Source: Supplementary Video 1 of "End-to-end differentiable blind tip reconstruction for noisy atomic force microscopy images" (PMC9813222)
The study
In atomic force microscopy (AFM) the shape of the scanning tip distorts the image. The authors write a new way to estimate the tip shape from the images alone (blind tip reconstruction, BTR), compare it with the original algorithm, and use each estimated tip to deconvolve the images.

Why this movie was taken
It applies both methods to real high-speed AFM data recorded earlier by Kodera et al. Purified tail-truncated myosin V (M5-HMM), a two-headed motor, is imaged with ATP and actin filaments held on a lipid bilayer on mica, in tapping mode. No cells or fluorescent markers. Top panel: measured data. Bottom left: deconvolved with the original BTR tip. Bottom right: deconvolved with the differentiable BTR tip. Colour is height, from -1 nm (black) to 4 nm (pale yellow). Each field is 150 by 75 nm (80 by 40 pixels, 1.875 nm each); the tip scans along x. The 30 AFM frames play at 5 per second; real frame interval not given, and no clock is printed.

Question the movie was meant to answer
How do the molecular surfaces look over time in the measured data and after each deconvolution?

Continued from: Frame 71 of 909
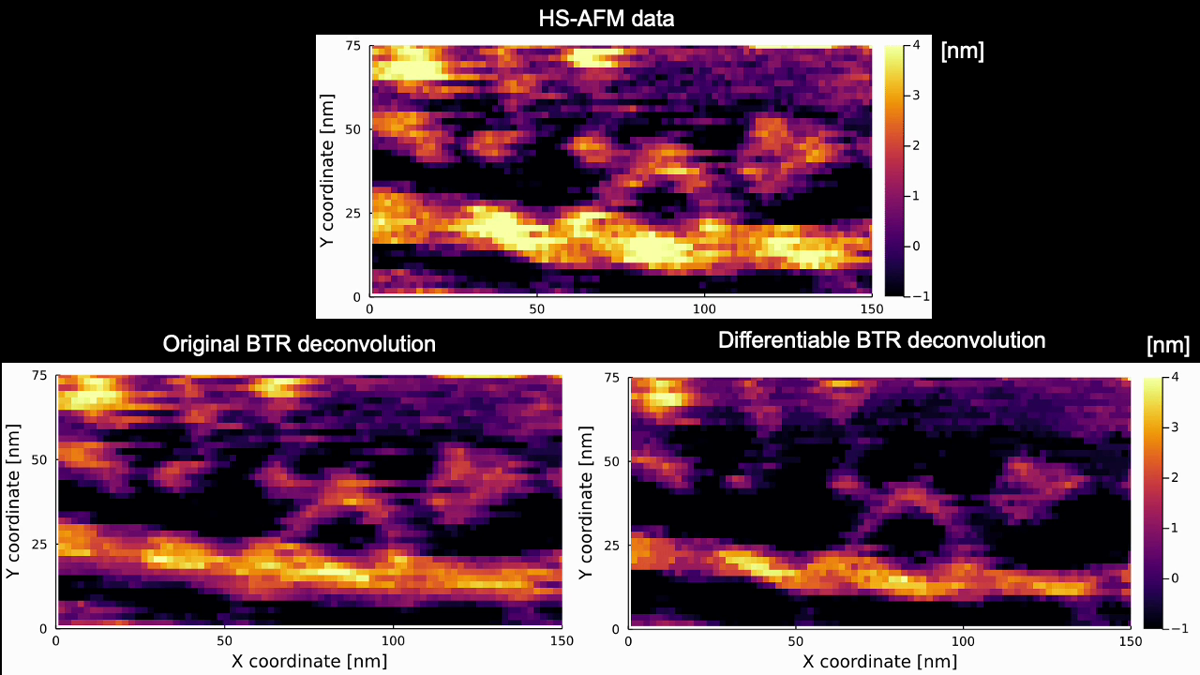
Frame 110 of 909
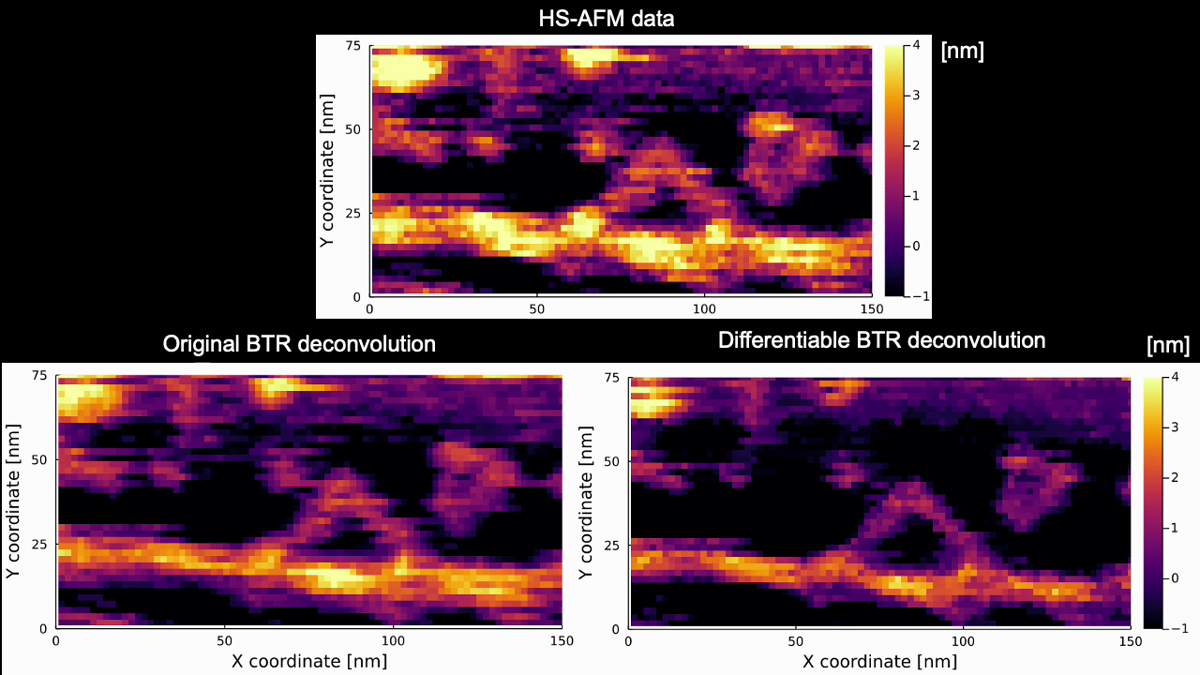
Myosin V is still waiting on actin with both heads, now over about 18 scans, and no completed step appears in any of them. The head farther from the knob, which looked low earlier, is a tall spot again about 40 nm from its partner. Its dimming was therefore probably a height fluctuation or tip noise, not release from actin.

The necks keep changing shape between these fixed heads. The arch is peaked, then round, then blunt-topped with streaks along the scan lines near the junction, and now a clean triangle with two fairly straight legs. The streaks may mean the junction moved while it was being scanned, although unstable tip contact would look the same.

The knob barely moves throughout. It merges with the apex in some scans but is separate now, while a short bump tops the junction itself and may be the coiled coil. A similar small knob sits farther away on the bilayer, which fits streptavidin scattered as obstacles.

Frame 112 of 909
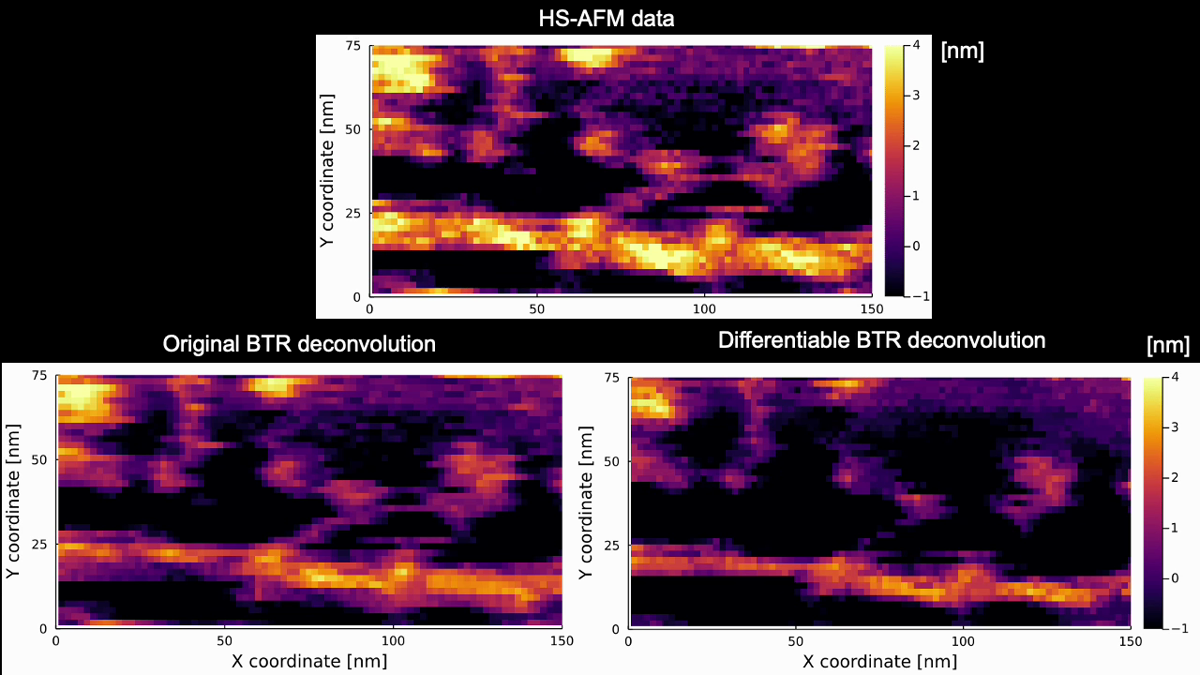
Myosin V has changed its pose more sharply in this scan than in any described so far: the neck farther from the outer knob no longer forms a leg down to actin. The nearer neck still slopes from its head up to the junction, which is slightly lower than before. In place of the other neck are thin streaks along single scan lines, some reaching the off-filament body.

This neck probably became mobile, moving faster than the tip could trace it, and its head may be letting go, which would start either a step or a brief release and rebinding. However, a bump remains at that head's old site, a little lower, so release is unproven, and the streaks could also come from unstable tip contact. No head appears at a new site yet.

Differentiable deconvolution also removes most of the nearer neck, which the measured data still show, so that absence is not detachment. The outer knob stays put, again favouring a separate adsorbed protein.

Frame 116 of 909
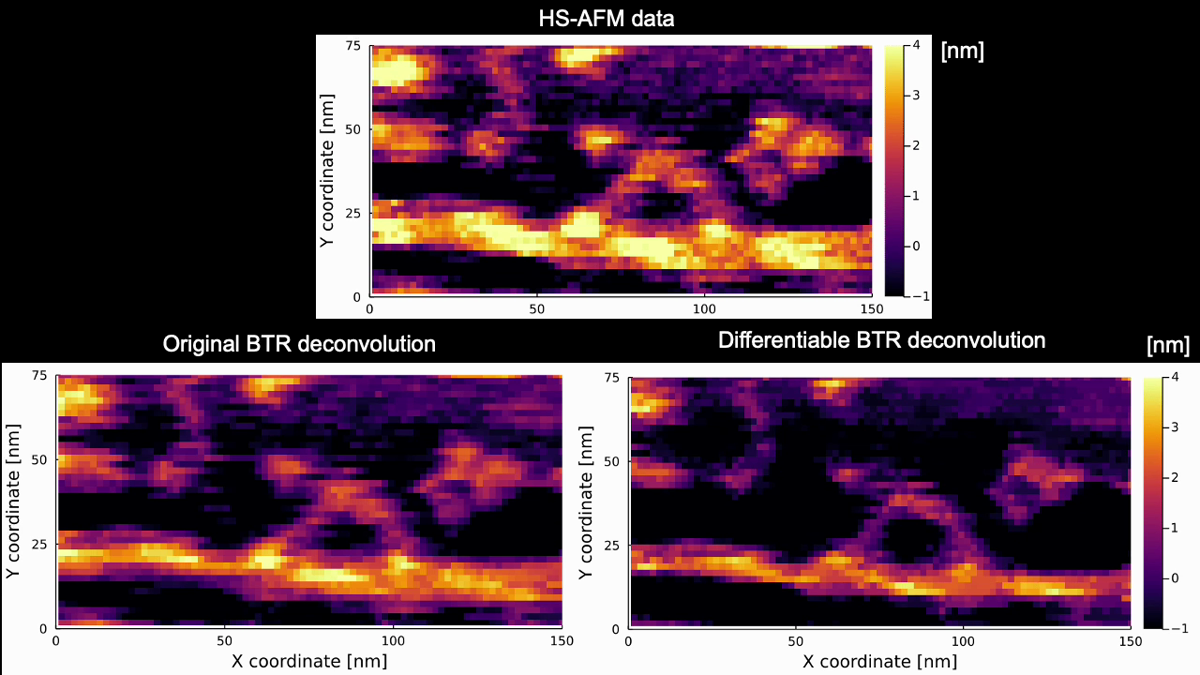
Myosin V is back in its two-legged pose without having stepped. The neck that had dissolved into streaks again runs from the junction down to its head, which is a tall spot at its old site, about 40 nm from its partner. A completed step would have placed that head on the far side of its partner.

Two explanations remain. The head may have let go and rebound to the same place between scans, a "foot stomp" that earlier HS-AFM work reported mostly for the leading head. Or the head may never have released, and only its neck moved too fast, or tip contact failed, during one scan. The bump that stayed at the site favours the second, but one scan cannot decide.

The returned neck bows outward while its partner is straighter. The off-filament body now looks lobed around a small hollow and is clearly separate from the neck, so the streaks reaching it showed no lasting attachment. Differentiable deconvolution again resolves both legs.

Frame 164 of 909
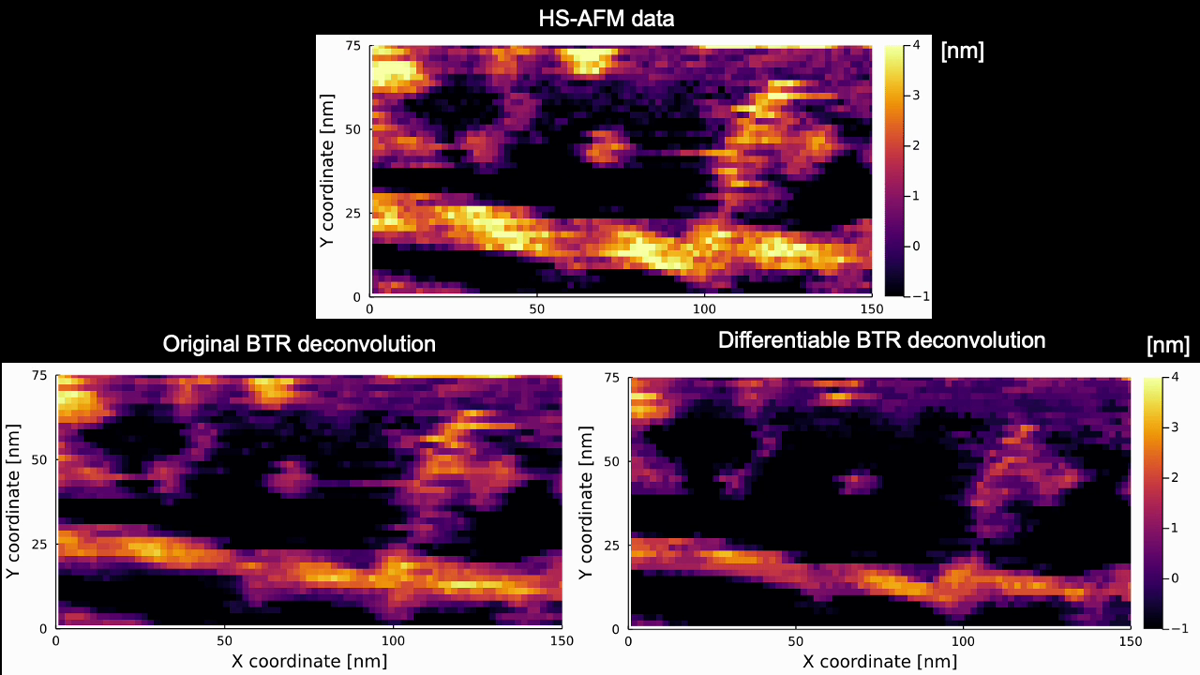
Myosin V has finally begun what looks like a step: the head nearer the knob has let go, and the molecule now pivots on its partner. After the two-legged arch held until late in this interval, the near head's tall spot drops from nearly 4 to under 2 nm and its neck is gone. A streaky arm rises from the remaining head's site and leans the opposite way, up to the off-filament body. This probably is the leading neck's power stroke swinging the junction forward, making the released head the trailing one and carrying it away from the knob.

At roughly 45 nm, the arm is longer than one neck and head, so it probably includes the free neck and head, held far from the filament. No new head is yet clear on actin beyond the pivot, so the step is incomplete. In earlier HS-AFM work, streptavidin was added as an obstacle to slow the step: the swinging neck paused against it with the two heads nearly in line, pointing opposite ways (PMC4256461). The off-filament body lies right in this neck's path, so a collision probably explains why the swing was caught at all.

Earlier in the interval the leading neck dissolved into streaks again, this time with its head spot lost for two scans, then both returned. That strengthens the foot-stomp explanation, though release remains unproven.

The knob stayed behind alone, so it is not the coiled-coil stub but almost certainly a separate adsorbed protein.

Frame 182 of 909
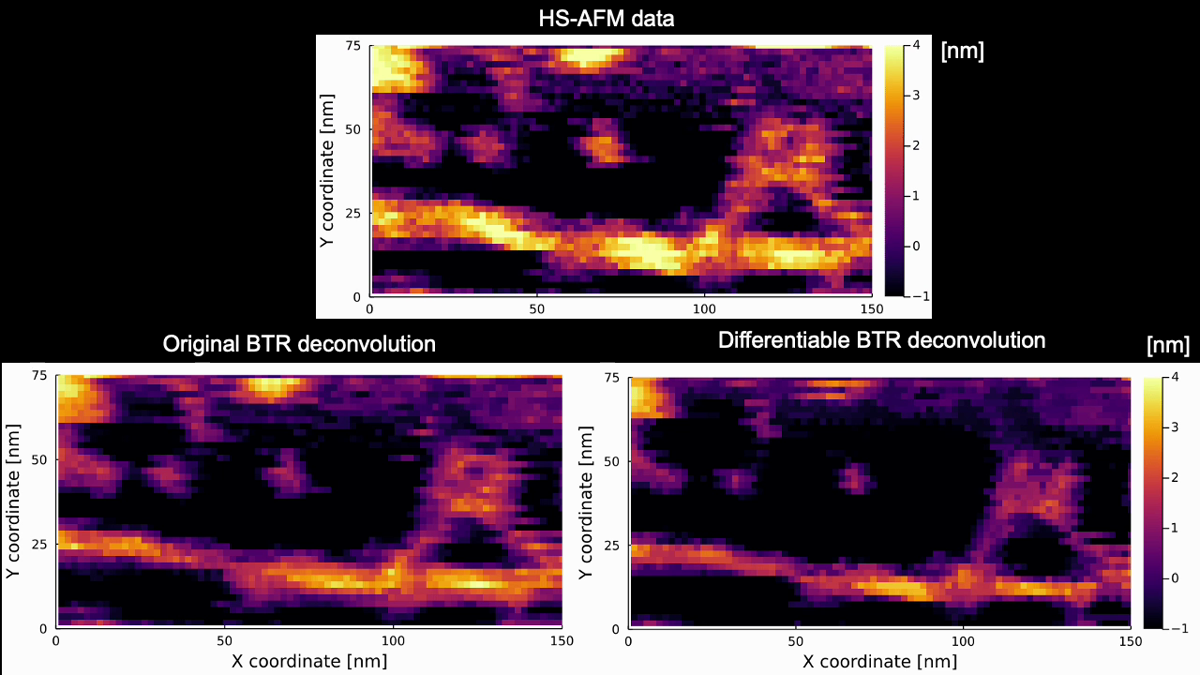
Myosin V appears to complete its step here: the freed head has probably rebound to actin beyond the pivot. In the next scan after the release, one head still held the filament and the streaky arm had drawn into a shorter, broader mass over the off-filament body. In the following scan a sharp two-legged arch stands on the far side of the old one. Its rear leg rises from the unchanged pivot site, and a new thin leg slopes down to actin roughly 40 to 45 nm ahead. That puts the moved head about 80 nm beyond its old site, near the expected 72 nm, so the former leader now trails.

Streaks give way to clear legs, as expected once both ends are anchored. The new head lies at the field's edge and is poorly resolved, and the bulky apex overlaps the off-filament body. The sequence fits a neck that paused against a streptavidin obstacle and then pushed past it, with the free head landing immediately afterwards, as earlier HS-AFM work describes (PMC4256461). In unobstructed molecules the free head stays off actin for only about 18 ms (PMC4391024), too short to be caught in two whole scans at roughly 147 ms each, so slowing by the obstacle, or by the tip, is likely.

The direction also shows that the neck that bowed and twice dissolved into streaks was the leading one, which fits strain and foot-stomping. Differentiable deconvolution keeps both legs.

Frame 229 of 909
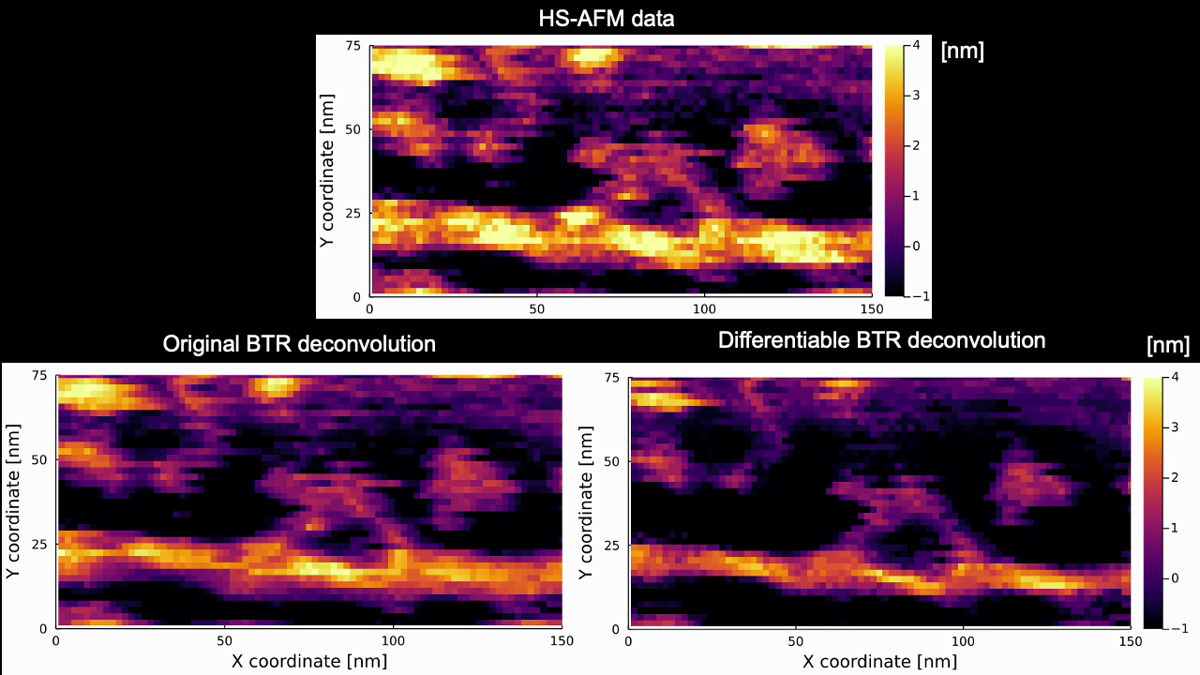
Myosin V has not walked backward: the recording has restarted, so the two-legged arch behind the completed step is the earlier wait replayed. The scans match the first pass in order, with the low round arch and joined knob, then the leading neck cut by a thin dark strip, then that neck whole and bowed. Even the noise is the same, which a real reversal could not reproduce. The last scan before the restart was therefore the end of the record, so the new head's landing rests on that scan alone, and these repeats must not be added to the wait.

Knowing the outcome, the head beside the knob is the trailing one. In the later scans both heads keep their sites while the necks vary. Now the leading neck runs fairly straight to actin and the trailing one looks broad and mottled, so curvature in one scan is a poor guide to direction, probably because thermal bending and tip noise mask strain. The arch's overall lean is steadier: through all these scans the trailing neck slopes more gently, and the junction sits about 3 to 5 nm nearer the leading head than the midpoint. Differentiable deconvolution narrows the trailing leg, so part of its width is probably tip broadening.

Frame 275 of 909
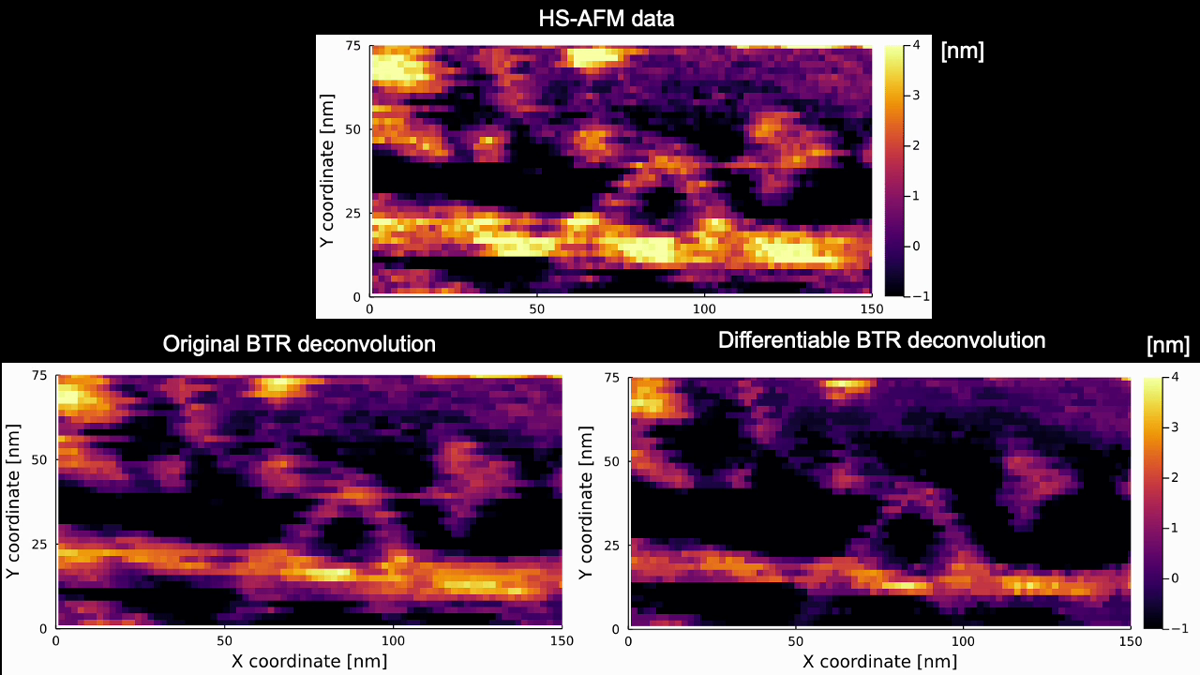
Myosin V is still in the replayed two-head wait, and these scans, some of them not sampled on the first pass, show no step. Both heads keep their sites about 40 nm apart while the arch is in turn broad, round, flat-topped, peaked and round again, with no progressive lean. The motor therefore seems held at its two heads, with thermal motion mostly in the necks and their junction.

The leading head's tall spot twice fades against the actin, but not in a lasting way: between the two faint scans it stands at full height, and it recovers again afterwards at the same site. The trailing head stays near full height in both faint scans, so a uniform height offset cannot explain the fading. A leading neck still reaches the filament after differentiable deconvolution, making a tilt or loose seating of the head, or varying tip contact, likelier than release.

A thin streak along the scan direction now links the apex to the off-filament body. It is probably junction motion or a tip effect, not a tether. The knob stays put as the arch reshapes, fitting adsorbed streptavidin.

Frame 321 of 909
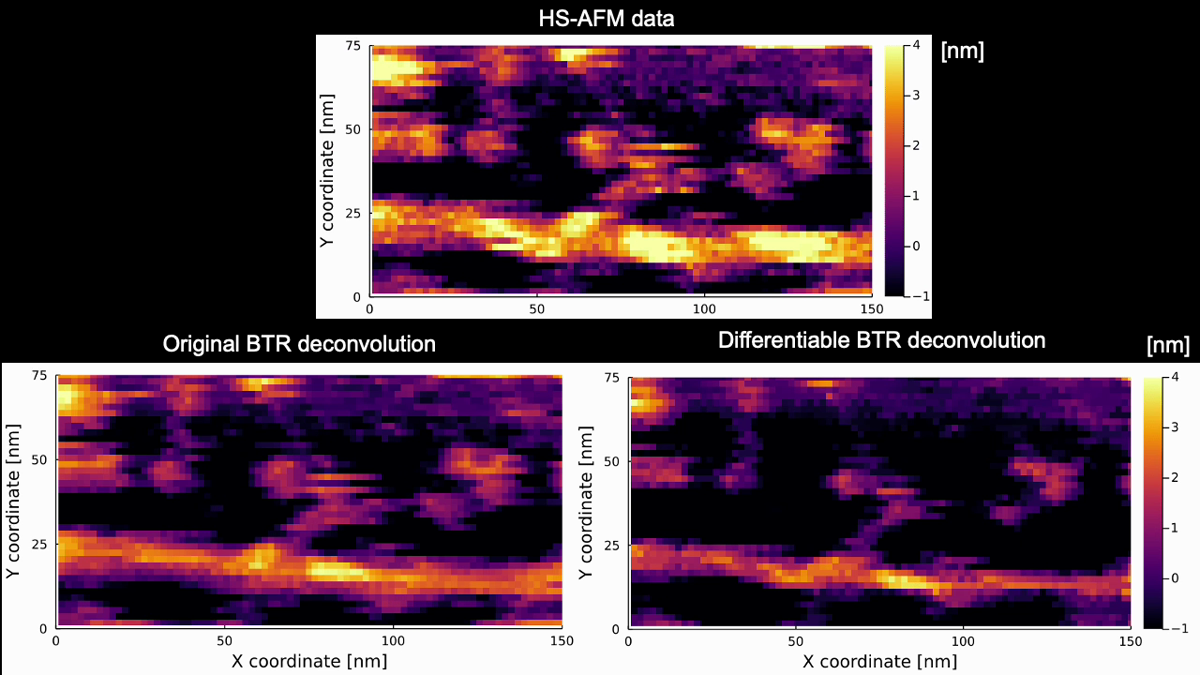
Myosin V loses contact between its leading neck and actin twice in this replayed stretch, and the second time its leading head appears to have let go while the trailing head stays bound. The first is the episode already seen on the first pass: for one scan the leading neck breaks into streaks, but its head remains as a bump about 3 nm tall, and both legs are back in the next scan. Several two-legged scans follow, with the arch peaked, round, then flatter.

Now the trailing neck still rises from its tall head spot but leans lower and further forward, as a neck past its power stroke might once its partner stops resisting. The leading neck is missing, and streaks along the scan lines mark a mobile junction or free neck. Unlike in the first episode, no clear bump is left at the leading site, in the measured data or after either deconvolution, although the actin ridges keep their height. That makes a foot stomp more likely here, although lost tip contact remains possible. A small lobe ahead of the junction is within reach of the free head, but may belong to the off-filament body.

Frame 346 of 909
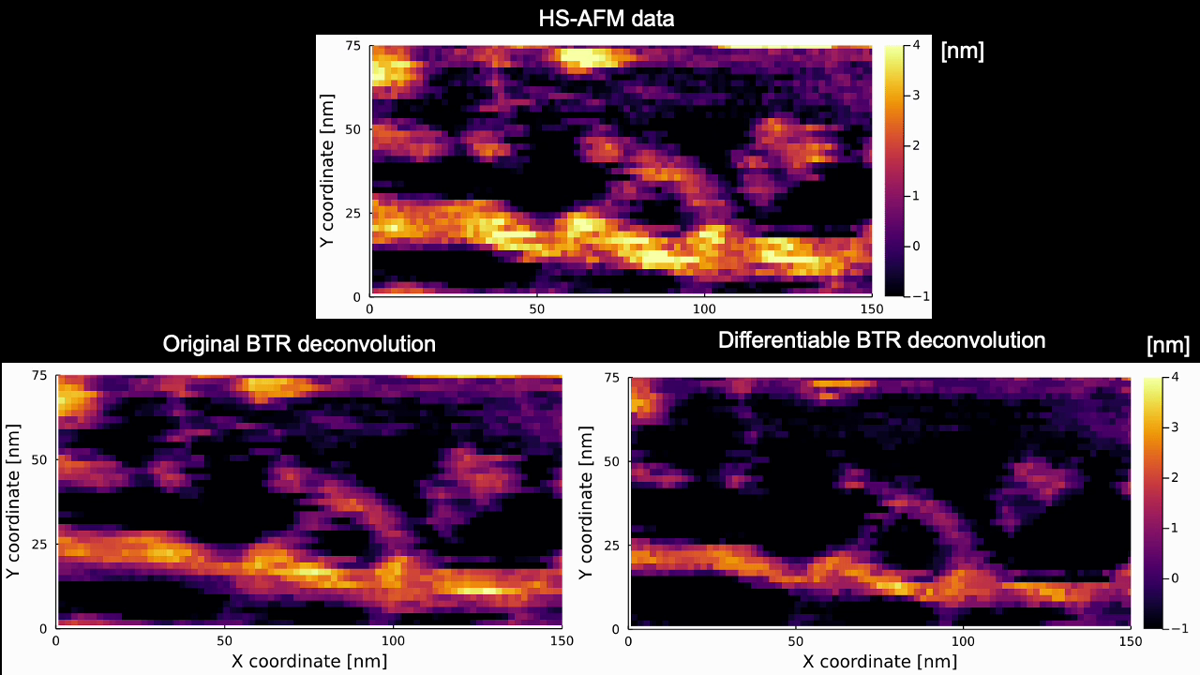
Myosin V has restored both legs without stepping, after its leading neck went missing for two successive scans rather than one. In the second of these the trailing neck also broke into fragments, but its head stayed at full height on actin, so the dimer remained anchored by that head. Streaks then also marked the filament's edge, so unstable tip contact probably contributed. If the leading head did release, it rebound to its old site, a foot stomp, since both heads reappear about 40 nm apart.

The restored arch is first broad, then round, and finally skewed: the leading neck makes a long outward bow down to a tall head spot, while the trailing neck is fainter and leans forward. A published fit of what appears to be this last scan found the leading lever arm more probably already swung down, as after ADP and phosphate release, while a scan a few frames earlier fitted the unswung state better (PMC9100425). If right, the leader is loaded and ready to drive the molecule forward. The fit is to a noisy image, so this remains a guess. The bow merges with the knob, but the first pass showed the knob staying behind, so contact does not make it part of the motor.

